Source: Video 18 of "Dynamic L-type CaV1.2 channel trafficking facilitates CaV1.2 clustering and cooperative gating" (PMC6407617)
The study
The authors express fluorescently tagged CaV1.2 channels with accessory subunits in tsA-201 cells (derived from human embryonic kidney) and study how the channels move, cluster and open, with and without drugs that depolymerize the cytoskeleton.

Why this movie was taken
To record calcium entry through CaV1.2 near the membrane by TIRF microscopy. Left panel: control (vehicle) cell. Right panel: cell treated with nocodazole (depolymerizes microtubules) plus cytochalasin-D (depolymerizes actin), 10 µM each. Cells also express PKCα, are held at −70 mV in 20 mM external calcium, and contain the calcium dye Fluo-5F with excess EGTA, which confines signal to entry sites; thapsigargin blocks release from internal stores. Colour is calcium, not the channel tag: dark red is low, white is high (change in calcium, 0 to 80, printed 'nm', presumably nM). Scale bar 5 µm. Images were acquired at 100 Hz; no clock is printed and playback speed is not stated.

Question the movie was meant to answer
What does the calcium signal near the membrane do over time in each cell, and where?

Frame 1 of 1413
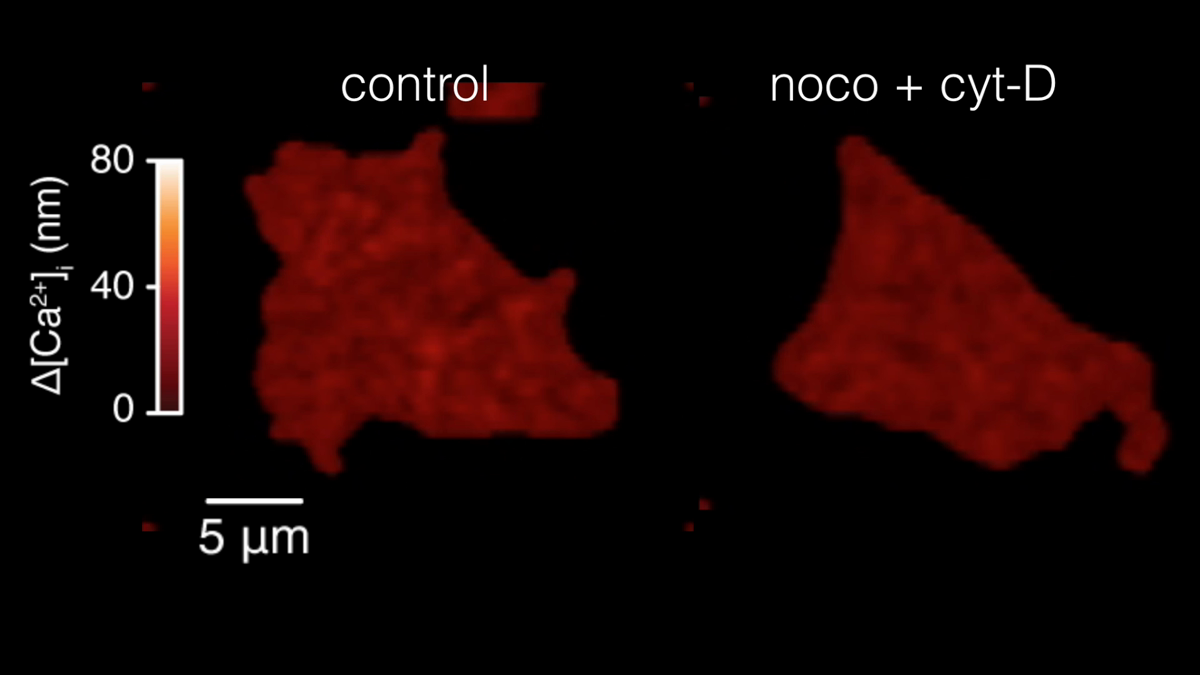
Each cell membrane carries CaV1.2 channels, which open mainly on depolarization. At −70 mV they are almost always shut, but an occasional opening admits a large flux, because the voltage and 20 mM external calcium both drive calcium inward. Calcium that enters binds Fluo-5F near the channel mouth and is then captured by the excess EGTA, so an opening should appear as a brief local spot, a sparklet. With stores disabled by thapsigargin, such a spot should report entry through the membrane. In other work, PKCα raises CaV1.2 activity and favours sites that open repeatedly, and clustered channels can open together. The comparison asks whether losing microtubules and actin, which help deliver and position channels, changes where and how often calcium enters.

At this moment both cells are essentially at rest: calcium across each adherent footprint sits low on the scale, with no sharply bounded entry site. The control cell is slightly more mottled, with a few faint patches in its central and lower parts. These could be weak entry, but noise or uneven dye and membrane contact are equally possible, and one frame cannot separate them. The treated cell is more uniform and still spread despite the drugs, so its footprint remains available for recording entry.

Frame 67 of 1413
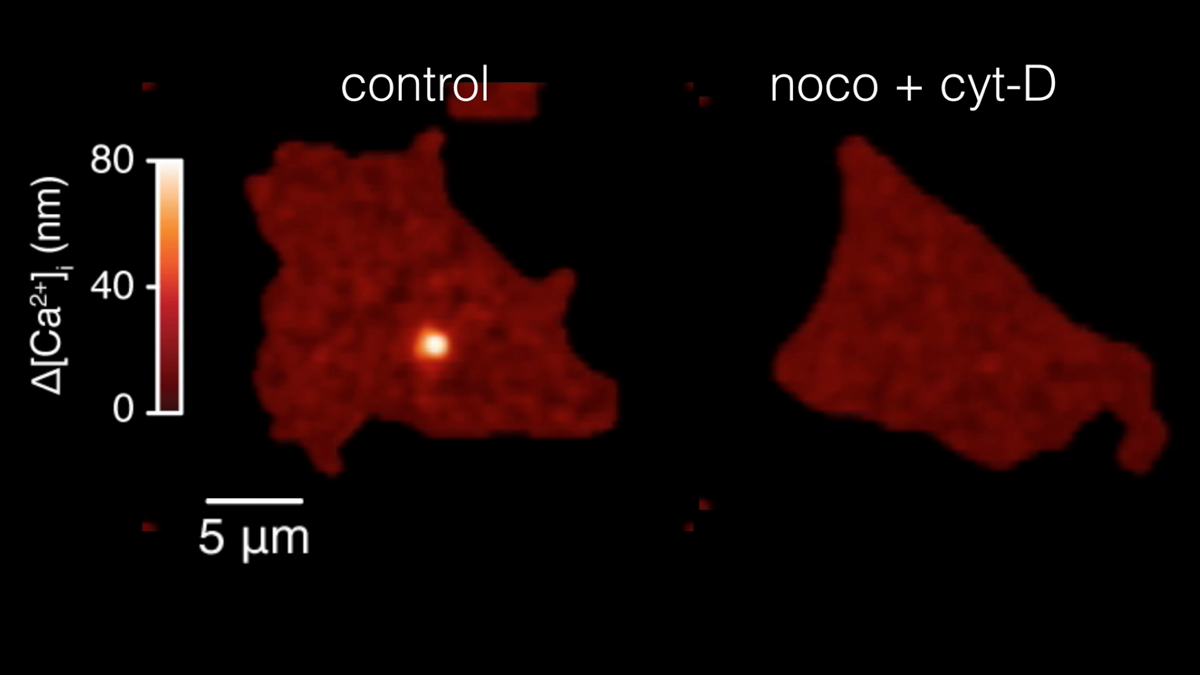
The control cell is now letting calcium in through one small membrane patch, which opens, shuts and opens again. A sparklet in the lower central footprint first reached the top of the scale midway through this interval, died down to a faint trace, and has now returned to the top at the same place, about 1.5 µm across, while the surrounding membrane stayed low. The quick collapse without spread fits entry that stops when channels close, with EGTA capturing the calcium already inside. Return to one spot suggests a fixed channel or small cluster with unusually high activity, probably favoured by PKCα. Resting membrane itself reads about 12 nM in both cells, so the peak is at least 65 nM above rest. In other work at 20 mM calcium, one CaV1.2 opening adds about 37-38 nM (PMC4360655), so two or more channels are probably open together, though this movie does not count them.

The faint patch noted at this site at the start stayed about 6 nM above rest until the first bright opening, when no other patch stood out, so weak early entry is likely. The treated cell shows no sparklet so far, too short a record to credit to the drugs.

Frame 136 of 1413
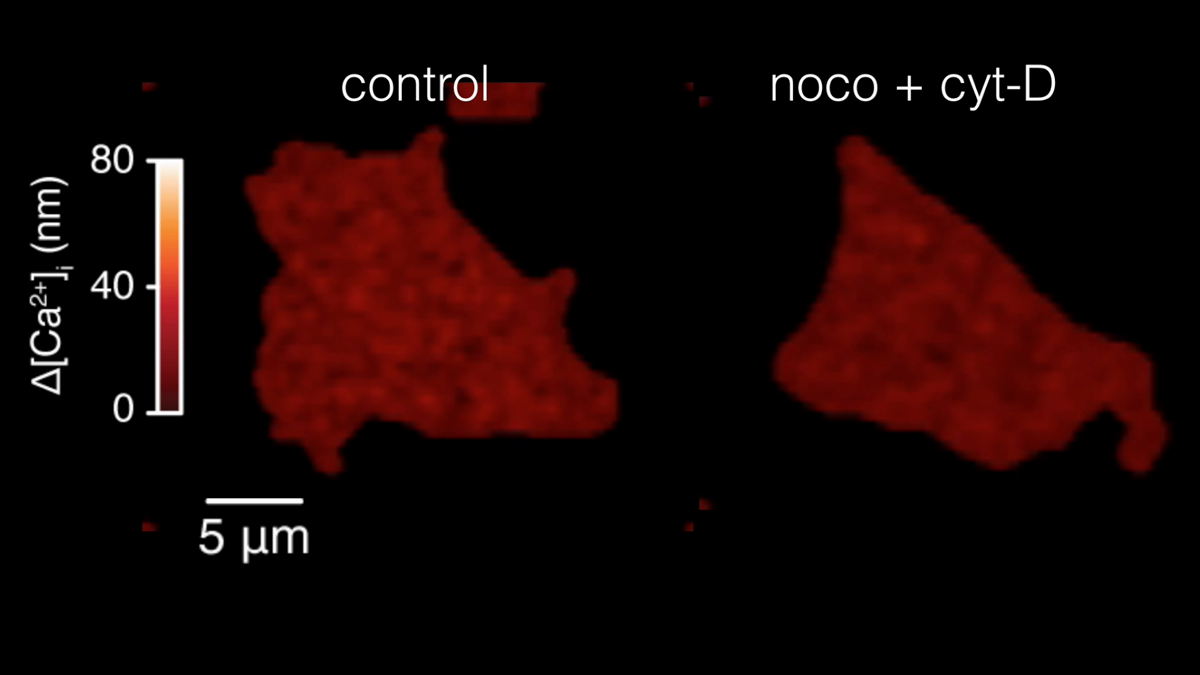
The active site in the control cell keeps bursting through most of this interval, and only then shuts. Calcium stays near the top of the scale at first, drops almost to the level of its faint trace, rebounds to about 50 nM, sits for a while between about 33 and 50 nM, and jumps once more to about 75 nM before fading to the resting background by roughly frame 127-136. These reversals show repeated reopening, not a single closure decaying in steps. The spot brightens and dims in place without an outward wave, so calcium is being captured locally, mainly by EGTA, and nothing suggests store release carrying the signal onward.

The middle levels lie about 20-40 nM above rest, so the upper ones match the 37-38 nM reported elsewhere for one opening (PMC4360655), and one channel could be open or flickering there, with a second joining at the peaks. The last faint patch probably reflects calcium-bound dye dissipating after closure.

No second site opens in the control cell, and the treated cell still shows no entry.

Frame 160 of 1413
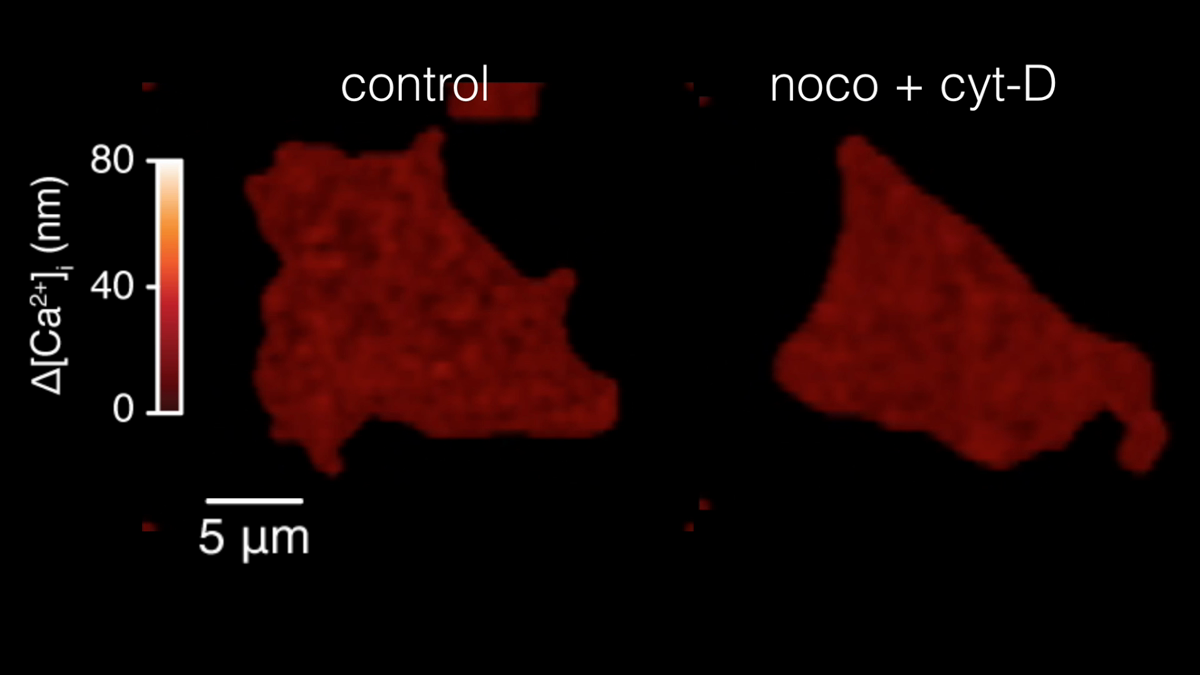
Both cells are back at rest, and no CaV1.2 site opens clearly in either one. In the control cell the formerly active patch stays at the level of the membrane around it, so its channels have stopped admitting detectable calcium. At −70 mV, silence between bursts is expected, because openings are rare even at a favoured site. Calcium-dependent inactivation after the earlier influx could add to the pause, but this movie cannot test that. The low background also shows that the earlier entry left no lasting local rise, consistent with EGTA holding the calcium it captured.

Faint patches come and go in the control cell, several of them toward its concave edge, but they shift position and stay well below the earlier sparklet, so they are best read as noise. The treated cell remains quiet, and with the control cell now silent too, this interval says nothing about a drug effect.

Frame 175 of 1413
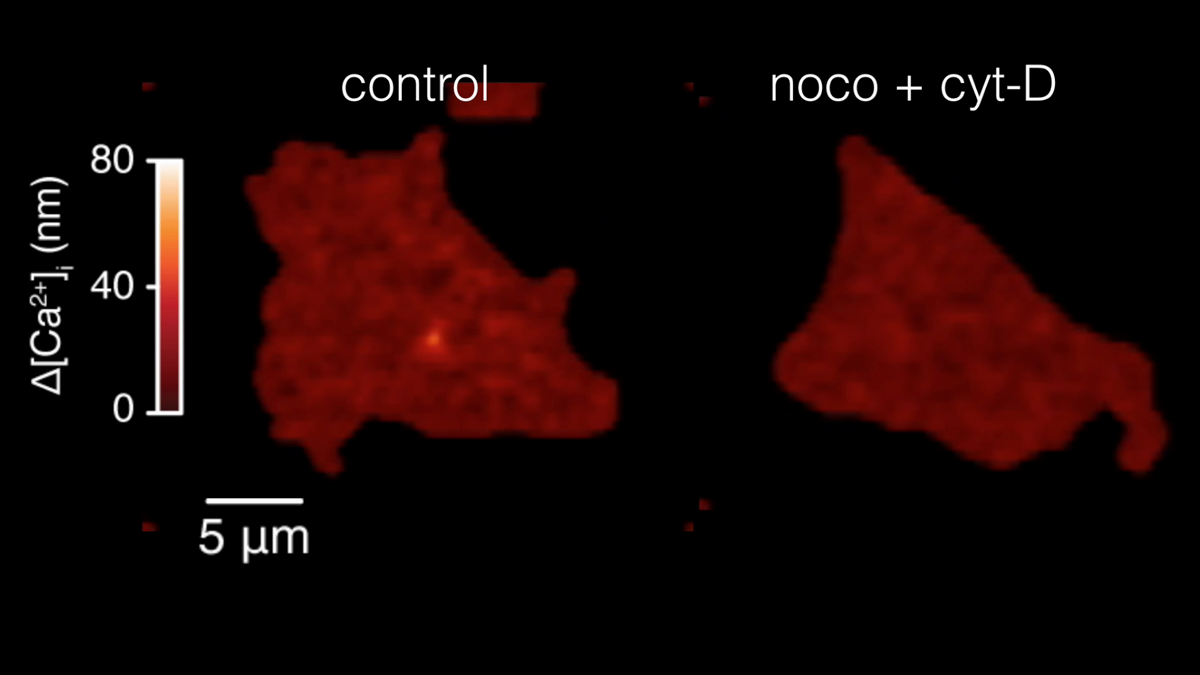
The control cell has started admitting calcium again, through the same small patch in its lower central footprint. Calcium there rises from background to a faint trace, climbs to about 55 nM, drops to around 40, then recovers slightly and is still raised now. Entry that continues without a full collapse suggests a channel staying open or flickering, with new influx balancing capture by EGTA.

Measured from the resting level of about 12 nM, these values are rises of roughly 30-43 nM, which bracket the 37-38 nM reported elsewhere for one opening (PMC4360655). One channel could therefore account for the whole event, including its brief peak. The core is under 1 µm across, narrower than the earlier saturating sparklet, with a weak, slightly wider skirt that probably reflects calcium-bound dye diffusing away.

The core's centre lies within about 0.1 µm of the earlier site's average position, so this is a persistently active channel or cluster reopening and not a new site. The rest of the membrane is quiet, and the treated cell remains silent.

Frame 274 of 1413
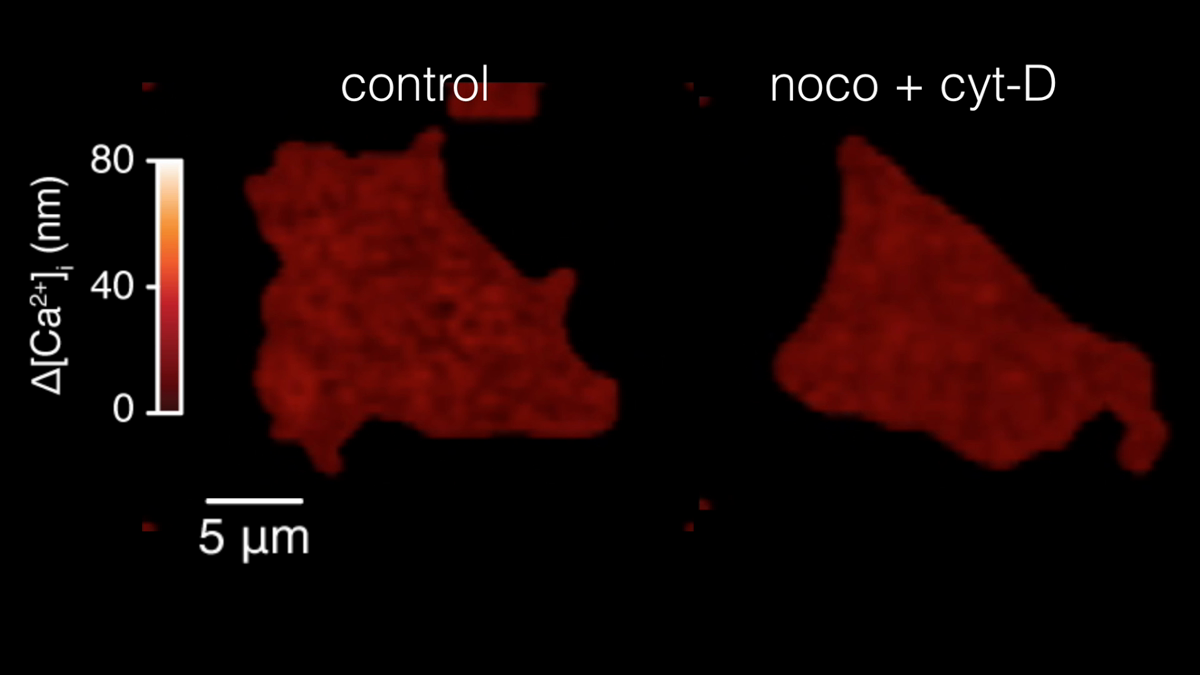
The active site in the control cell fires a strong burst and then shuts, and its membrane returns to rest. Calcium there first sinks to a faint patch, about 9 nM above rest, which may be calcium-bound dye or openings too brief to resolve. It then surges to the top of the scale near frame 200, dips to about 40 nM, surges again, and collapses near frame 220. The dip stays well above rest, so at least one channel probably remained open or reopened quickly, while the surges probably need two or more at once.

After the collapse a weak residue fades over the next few tens of frames before the site becomes indistinguishable from background. The core is still on the earlier site to within about 0.1 µm on average, strengthening the case for one persistent small cluster.

The signal again disappears without spreading across the footprint, as expected with EGTA buffering and disabled stores. A faint patch near the control cell's lower outer edge appears once and is too weak to call a second entry site. The treated cell still shows no sparklet.

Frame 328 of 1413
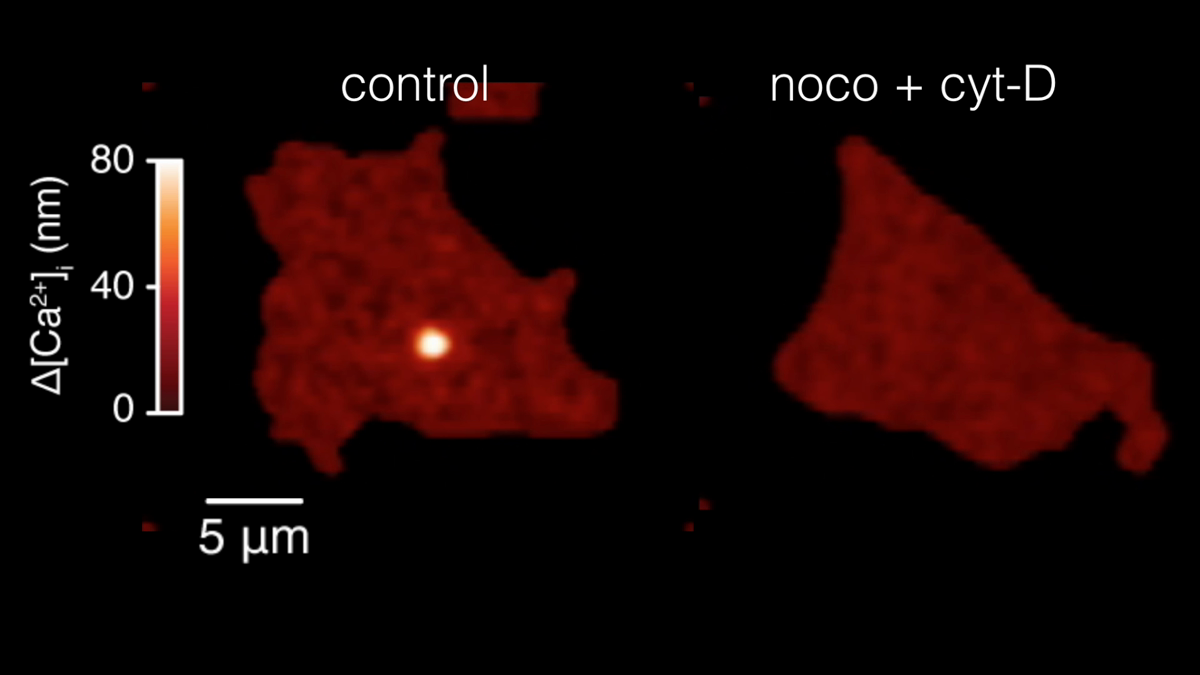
The active site in the control cell has reopened after a silent spell, first briefly and then strongly. Its membrane stays at rest until about frame 300. Calcium in the lower central footprint then rises to about 45 nM and falls back to background within a few frames. Soon after, it climbs to about 45-60 nM, holds there briefly, and surges to the top of the scale. The signal widens to roughly 1.6 µm as it brightens, but stays centred on one point, as expected when stronger influx from a fixed source pushes more calcium-bound dye outward before EGTA captures the calcium.

The first opening stands about 34 nM above rest, close to the 37-38 nM reported elsewhere for one channel (PMC4360655), so it is probably a single opening. The further rise probably means that two or more clustered channels are open together. Cooperative gating could produce this, but so could chance overlap. The scale saturates, as it did in the previous burst, so the two peaks cannot be ranked.

Any inactivation left by earlier influx was evidently reversible. The treated cell remains silent.

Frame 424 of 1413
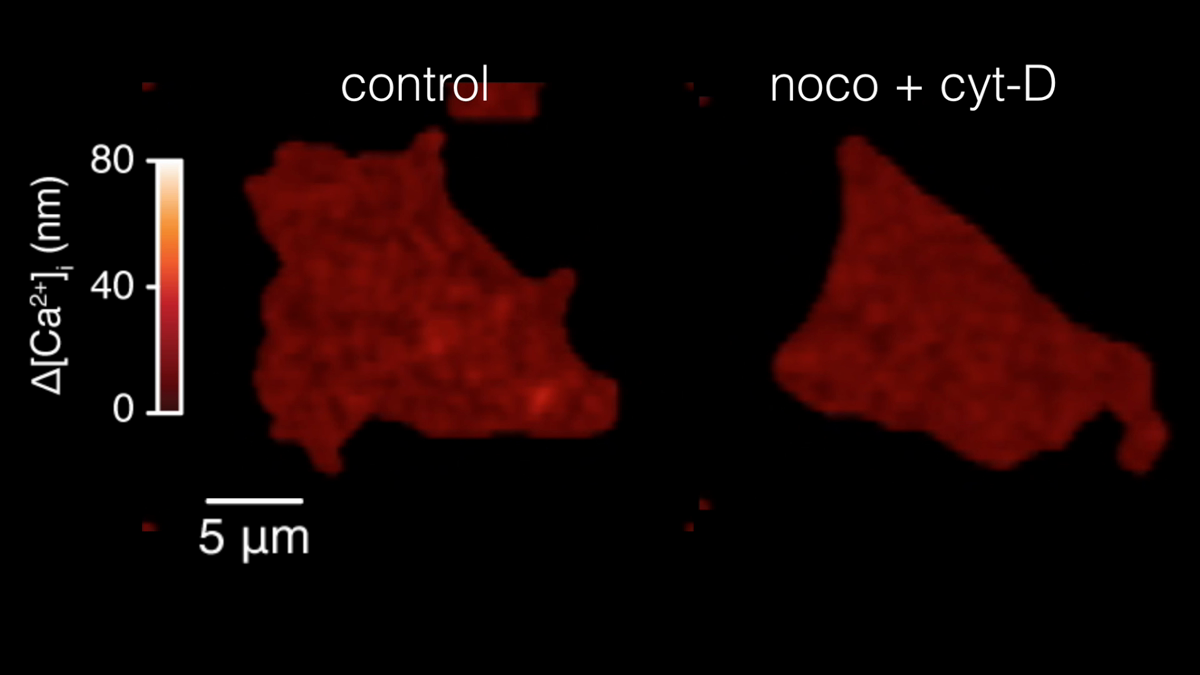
The active site in the control cell sustains a long burst before shutting, while a second, weaker entry site starts up in the cell's lower outer arm. At the main site, calcium reaches the top of the scale again and again, with dips to between about 30 and 45 nM, but never falls to background until the end. This suggests several clustered channels, with the number open rising and falling while at least one stays open or reopens often. The dips are near or below the level expected of one open channel. After a long final plateau near the top of the scale, calcium drops within a few frames to a faint, blurred trace, which fits channel closure with the last calcium-bound dye dissipating.

The second site appears near frame 390 and peaks twice at about 35-38 nM, roughly 25 nM above rest, outlasting the main burst. It recurs at one place, so noise is unlikely. Its distance, about 6 µm, and the quiet membrane between the two argue against spread from the main site. Brief openings averaged within a frame, or channels where the membrane lies farther from the glass, could explain its weakness.

The treated cell remains silent.

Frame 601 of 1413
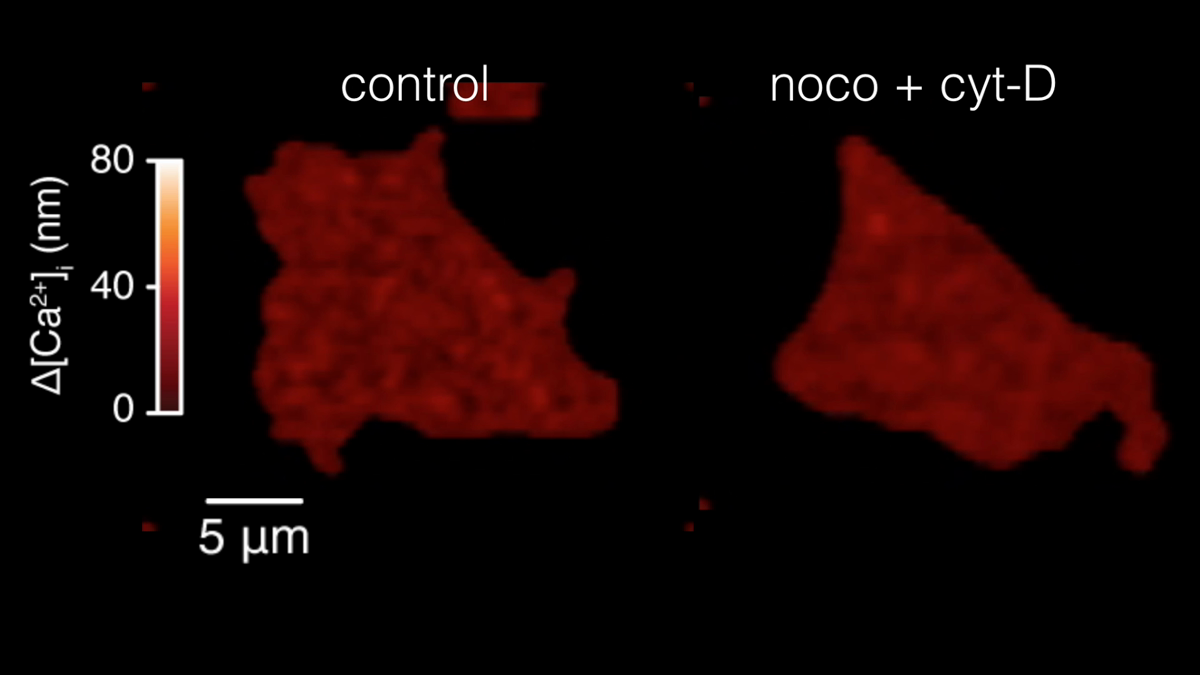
The main site in the control cell has gone quiet and stays at background, while the weaker site in the lower outer arm keeps opening. Calcium in the arm fades, then returns near frame 480 as a core about 1 µm across, reaching about 38 nM. It spikes again near frame 508 at about 32 nM and then lingers as a faint, broader patch that slowly weakens. Repeated cores at one place establish a second entry site. The higher peak is a rise of about 26 nM, below one full opening as measured elsewhere, so brief openings averaged within a frame would suit it. The faint patch may be calcium-bound dye or unresolved flicker. The main site's pause fits channels that gate in bursts, although run-down or removal of its channels would look the same so far.

The treated cell shows its first candidates, two compact spots late in the interval, one about 24 nM in its lower broad part and one about 21 nM near its narrow upper tip. Each stands out from a smooth background but appears in one sampled frame only, so each could be a brief CaV1.2 opening or noise. If either recurs, channels can still open at the membrane without an intact cytoskeleton.

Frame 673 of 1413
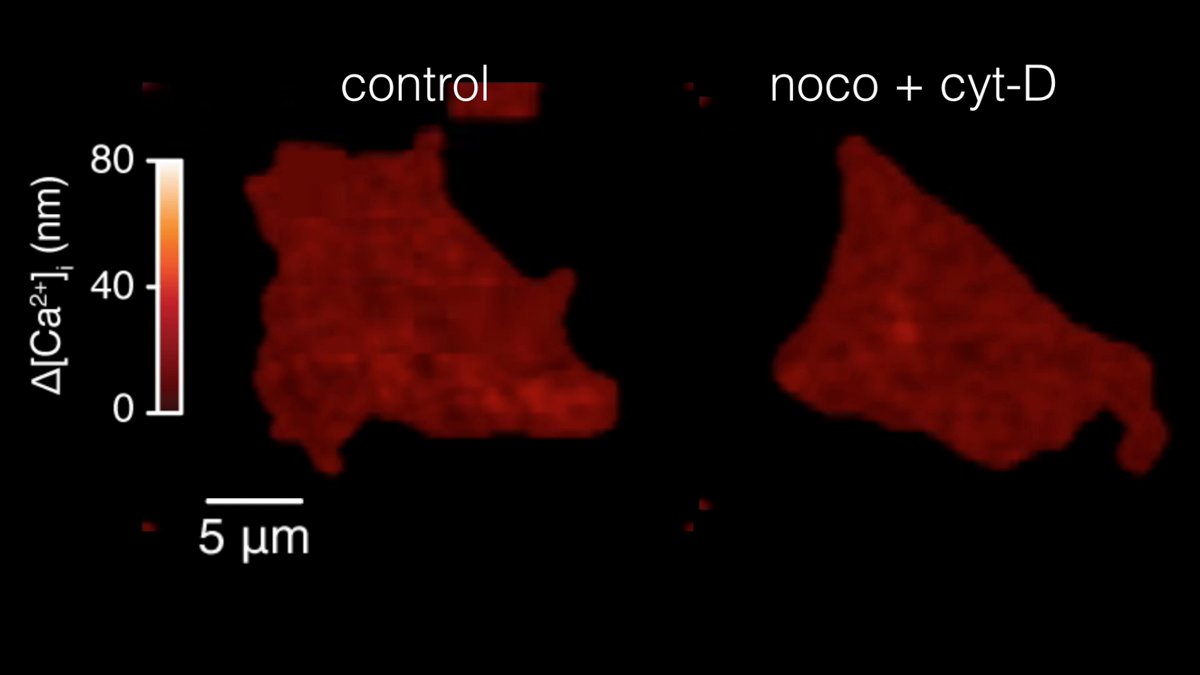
The weaker site in the control cell's lower outer arm is becoming active again, while its main site stays shut. Calcium in the arm is only slightly above background for most of the interval and then rises to a diffuse area of about 20-25 nM in the last frame. Without a bright core, this could be calcium-bound dye spreading from a brief opening, or the start of a new one. Image compression blurs the patch's edges here, so its width is a poor guide to calcium spread.

The treated cell's earlier candidate near the upper tip does not return, so it remains unconfirmed. A new spot opens in the cell's middle, some 6 µm away, and stays visible at about 20-23 nM in every sampled image over the last ten frames. It is just over 1 µm across and holds its place to within about 0.3 µm. Noise would not persist at one point like this, so the spot probably reports CaV1.2 channels opening repeatedly there. At only about 10 nM above rest, it is far weaker than one fully resolved opening, and one weak site does not establish a drug effect.

